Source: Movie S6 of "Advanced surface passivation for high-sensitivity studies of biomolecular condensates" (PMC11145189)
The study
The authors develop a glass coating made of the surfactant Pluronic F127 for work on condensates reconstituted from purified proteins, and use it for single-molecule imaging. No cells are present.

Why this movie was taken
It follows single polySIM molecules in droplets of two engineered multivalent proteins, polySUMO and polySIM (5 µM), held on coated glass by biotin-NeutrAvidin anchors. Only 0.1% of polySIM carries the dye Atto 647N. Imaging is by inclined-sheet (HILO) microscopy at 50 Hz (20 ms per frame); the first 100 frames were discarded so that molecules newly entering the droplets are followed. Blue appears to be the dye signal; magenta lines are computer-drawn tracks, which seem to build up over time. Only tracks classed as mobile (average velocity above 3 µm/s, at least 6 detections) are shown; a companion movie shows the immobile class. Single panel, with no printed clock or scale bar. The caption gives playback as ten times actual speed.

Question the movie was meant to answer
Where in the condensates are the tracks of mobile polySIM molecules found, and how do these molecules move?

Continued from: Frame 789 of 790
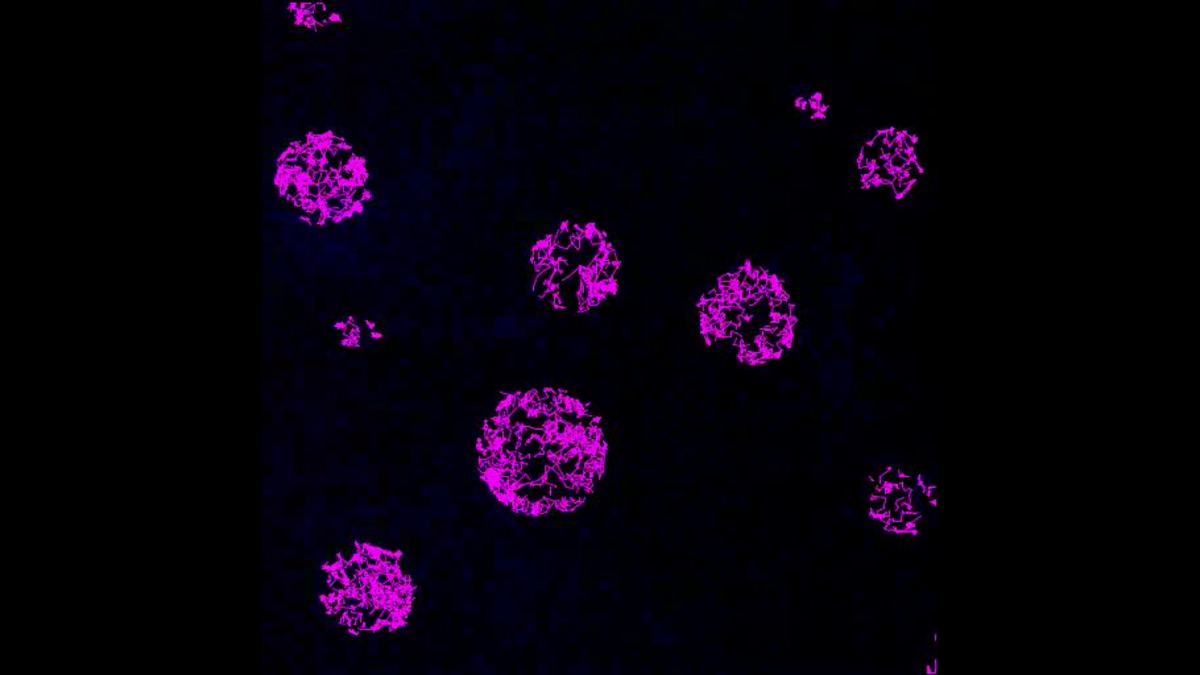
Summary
PolySUMO and polySIM form droplets through many weak SUMO–SIM contacts. From other work, such contacts break and reform quickly, so a polySIM chain can move while the network persists. With 0.1% labelled, each track follows one sparse molecule.

At frame 3, only four sites carried mobile tracks. By frame 45, separate molecules had outlined several rings, with under a quarter of new paths in the inner half of the projected area. From frames 45 to 109 tracks spread across the largest droplet, and through frames 209–409 rims filled, the lower-left interior became densely tracked and a tangle formed inside the largest droplet. By frame 609, paths covered much of the upper-left droplet and one had entered the droplet above the largest. Additions then fell to about a third of the earlier rate, while immobile tracks in the companion movie, brief dye spots and background haze all fell to about half. Fewer labelled molecules were being detected, through dimmer illumination, focus or bleaching. Outlines stayed fixed, consistent with anchoring.

Many paths of six or more detections appear within one or two movie frames, although each detection takes 20 ms. A movie frame therefore probably spans several exposures, as the tenfold playback implies, and absolute times are uncertain. Because tracks accumulate, their density records history, not how many molecules are present.

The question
Mobile tracks lie almost entirely at droplets, and by the end they cover rims and projected interiors about equally: 53% of the tracked area lies in the inner half of the larger droplets. An early rim bias (to frame 45) fades as more molecules are sampled. In the companion movie of the same field, only 18% of the immobile coverage lies in the inner half, so held molecules, not mobile ones, mark the edges. Gaps persist right of centre and in the droplet above the largest, but other droplets fill. Paths are short, bent and folded in all directions, with occasional longer straight steps, suggesting diffusion with rebinding. Molecules in other condensates likewise switch between confined and mobile states (PMC10264073). Projection cannot separate interior from upper or lower surface, and no diffusion coefficients are shown.

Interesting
1. Immobile polySIM concentrates at the rim while mobile polySIM spreads over the whole droplet. Arriving chains may bind tightly at the edge, or bleach before moving inward; motion up or down the droplet's side would also look slow in projection. I am confident of the pattern, not its cause. Three-dimensional tracking with a droplet marker, and longer tracks that catch switching, would test it.

2. Mobile tracks pile up at the lower-left edge of the largest droplet (frames 409–789), where immobile tracks also cluster. This could be a SUMO-rich patch, an anchor-related contact, or one molecule tracked in pieces. My confidence is low. Labelled polySUMO and NeutrAvidin, repeat recordings, and a SIM mutant would distinguish these.

3. Small isolated sites at left and upper right gain repeated, spreading tracks of both classes, and the left site shows dye spots from the first frames. They may be tiny condensates exchanging polySIM, or sticky coating defects. I moderately favour condensates. A bulk droplet marker, polySIM without polySUMO, and dissolving the droplets with excess monovalent SUMO or SIM would test this.

